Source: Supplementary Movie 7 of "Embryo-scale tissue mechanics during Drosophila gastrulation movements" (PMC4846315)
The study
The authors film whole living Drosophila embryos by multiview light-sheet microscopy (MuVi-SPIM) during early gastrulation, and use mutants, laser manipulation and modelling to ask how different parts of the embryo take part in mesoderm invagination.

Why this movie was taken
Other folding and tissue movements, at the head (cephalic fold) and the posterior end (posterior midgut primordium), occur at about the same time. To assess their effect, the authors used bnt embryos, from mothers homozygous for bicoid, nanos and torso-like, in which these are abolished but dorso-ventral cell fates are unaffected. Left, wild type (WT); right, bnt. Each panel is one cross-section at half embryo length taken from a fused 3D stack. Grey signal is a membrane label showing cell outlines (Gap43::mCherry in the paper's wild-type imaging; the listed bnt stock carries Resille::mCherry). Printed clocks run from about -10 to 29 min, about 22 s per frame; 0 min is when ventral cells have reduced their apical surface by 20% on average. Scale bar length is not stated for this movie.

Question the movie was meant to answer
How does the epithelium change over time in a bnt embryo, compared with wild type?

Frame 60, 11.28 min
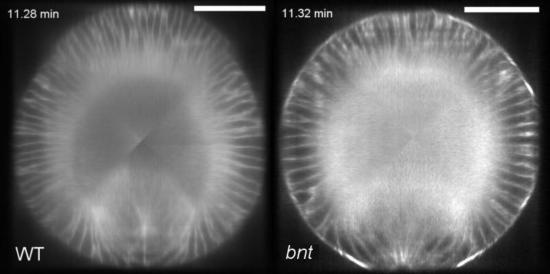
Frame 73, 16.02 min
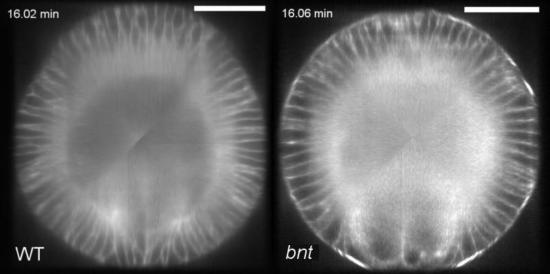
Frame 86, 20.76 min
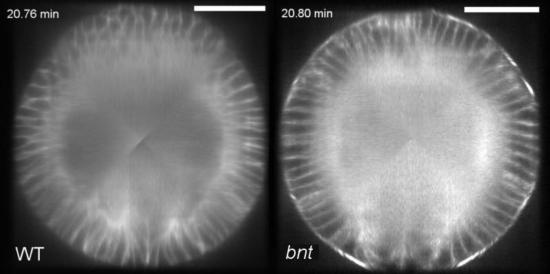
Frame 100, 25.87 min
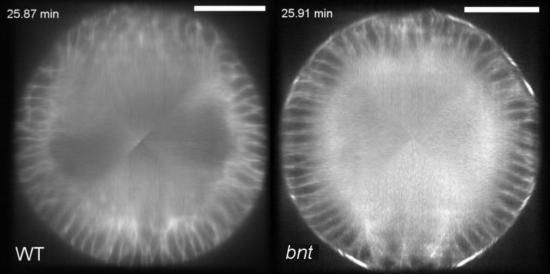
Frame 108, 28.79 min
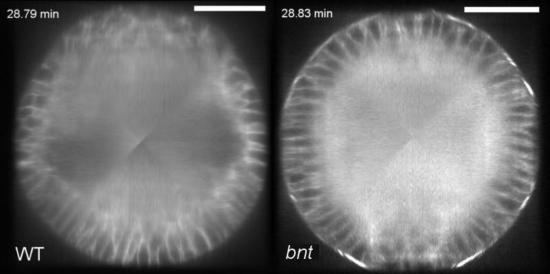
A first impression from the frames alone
Closure over the bnt midline seems to stall, leaving bunched flank bases and small dark surface profiles. Seen: after the bnt furrow forms, the two bright basal bunches approach each other, then stay about the same distance apart from about 20 to 29 min. The ventral surface between them shows small dark profiles split by thin membranes. In wild type the bunches merge and parallel ectodermal columns cross the midline. This persists for over 8 min, so a 4-5 min lag explains it poorly. Inference: axial extension or posterior flow may help release basal tension or bring the ectoderm edges together; alternatively, mesoderm cells remain at the surface. Bright yolk and scattering limit the reading.

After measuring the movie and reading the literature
Mutant furrow seals, then the flanks creep slowly
In one filmed fly embryo lacking head-to-tail patterning, the belly furrow does seal at the midline, but the side tissue then creeps in slowly and still leaves a strip of unidentified tissue between the two sides when the movie ends.

Three tests that this claim needs could not be run: a fate marker for the midline cells, an en face view of the bnt ventral surface at 20-29 min, and any perturbation that separates causes. What follows rests on one bnt embryo and one wild type in this movie.

The reader's picture is partly right. The bnt furrow does seal: a midline seam forms at about frames 68-72 and lasts to the end. The basal bunches do not stop; they close by a further 8-14% over about 7 min. The bnt right flank slows from about 3 to about 1 um/min in 6 of 6 tracks, but 8 of 8 tracks on both flanks still add 7-10 um after frame 84 (50 um bar assumed). This is creep, not arrest.

Is it more than a delay? At the last frame, bnt displacement is below lag-matched wild type in 8 of 8 tracks for lags of 10, 14 and 18 frames. Three measurements go the other way. Late speed is lower than wild type in only 5, 6 and 8 of 8 tracks at those lags, with no consistent right-flank deficit at the two shorter ones. A second wild type, Movie 1, has bunches 0.38 embryo widths apart about 6 min after sealing, at least as wide as bnt (about 0.31-0.34). One angle shows no displacement difference (37.3 um in each). The shortfall is therefore secure for this pair of embryos, while a mutant-specific late failure of bunch convergence is not.

The strip between seam and ectoderm has a wild-type counterpart: at 11 min Movie 1 shows stretched grey cells beside a sealed seam, mostly replaced at mid-length by 17.6 min. Supp Fig. 7a shows seam and strips lasting in one bnt kymograph. I infer a prolonged intermediate, perhaps with peripheral mesoderm or mesectoderm near the surface. The small dark profiles are darker than cell lumens and may be grooves; the ventral edge is flattened from frame 1.

The source paper already plots the main point. In Supp Fig. 7f, 3 of 3 bnt curves bend over yet keep rising to about 32 min, and the text says lateral cells keep moving after internalization. It stops wild-type curves at about 14 min, and Supp Fig. 3 scores no closure event. I found no mention of retained surface cells. The reader's proposed cause, axial or posterior flow, is untested here.

Decisive next step: project the existing bnt stacks en face at 20-30 min, beside wild types imaged as long, then repeat with Snail and mesectoderm markers.

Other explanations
1. Fixed delay plus normal embryo variation (0.25). For: the paper reports a delay; Movie 1 WT is wider than bnt at ~6 min after sealing; speed differs from WT in only 5-6 of 8 tracks at lags 10-14. Against: final displacement low in 8 of 8 tracks at all three lags; 3 of 3 bnt curves in Supp Fig. 7f bend over and are at about 24-34 um at about 32 min, while WT reaches about 33 um by 14 min.

2. True arrest or failed closure (0.05). Against: 8 of 8 tracks add 7-10 um after f84; seam closed.

3. Dark profiles are grooves or perivitelline pockets over sealed ectoderm or mesectoderm (0.2 as the whole explanation of the surface pattern; about 0.4 as contributor). For: darker than lumens. Against: does not explain low displacement.

4. Mesectoderm rounding for mitosis (under 0.05). Division after midline meeting is known; no division figure is resolved.

5. Ventral-edge contact, fusion or crop artefact: likely contributor to surface appearance. Flat edge is present at f1. Cannot produce seam or flank motion.

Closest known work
Nearest: PMC4846315 (source, opened). Same experiment; plots slow late displacement (3 bnt curves) and, in one kymograph, the lasting seam with strips. Left as new: only the unproved suggestion that the strip is retained peripheral cells.

PMC11081494 (opened, passages): WT and twist; mesoderm pulls ectoderm ventrally; mesectoderm cells meet at the midline. No bnt passage among those returned.
PMC4636290 (opened, passages): endoderm invagination pulls the germband along AP, tsl tested. Related to the axial-flow idea; no ventral closure in bnt in passages read.
PMC9081377 (opened, passages): lateral ectoderm compression aids invagination; posterior midgut and cephalic furrow named as possible contributors. No bnt measurement in passages read.
PMC12951602 (opened, passages): mesectoderm cells meet and seal at the midline, then divide; normal end state.
PMC9187723 (opened by keyword): no match for bnt, bicoid, bcd, terminal, torso.
PMC5693868 (abstract only): Brd mutants; furrow forms then unfolds.

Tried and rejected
Row finder at y246-252 locked onto static vitelline glare on the bnt left; not used. Outer-ring bnt left tracks (170-194 deg, 3-8 um) locked onto glare or masked contour; replaced by a deeper ring. The 2D bunch finder also hit vitelline glare on the bnt left (marker at x 350), so its bnt values (0.35-0.43) are rejected; only its WT values are used, and the bnt fraction comes from a check rows over the a check width. Mixing two finders weakens that comparison. WT bunch finding fails late (a check jumps at f103; a check 0.33 at f105). First tracking script used a 100 um bar and failed on bnt; discarded. Dark profiles could not be split into cells or grooves. Seam contrast does not separate genotypes. Movie 8 (no furrow, ends 15 min) and Movie 11 (one-sided fixation, ends 15.8 min) do not test the claim. Seven searches found no paper on late ventral closure in bnt.

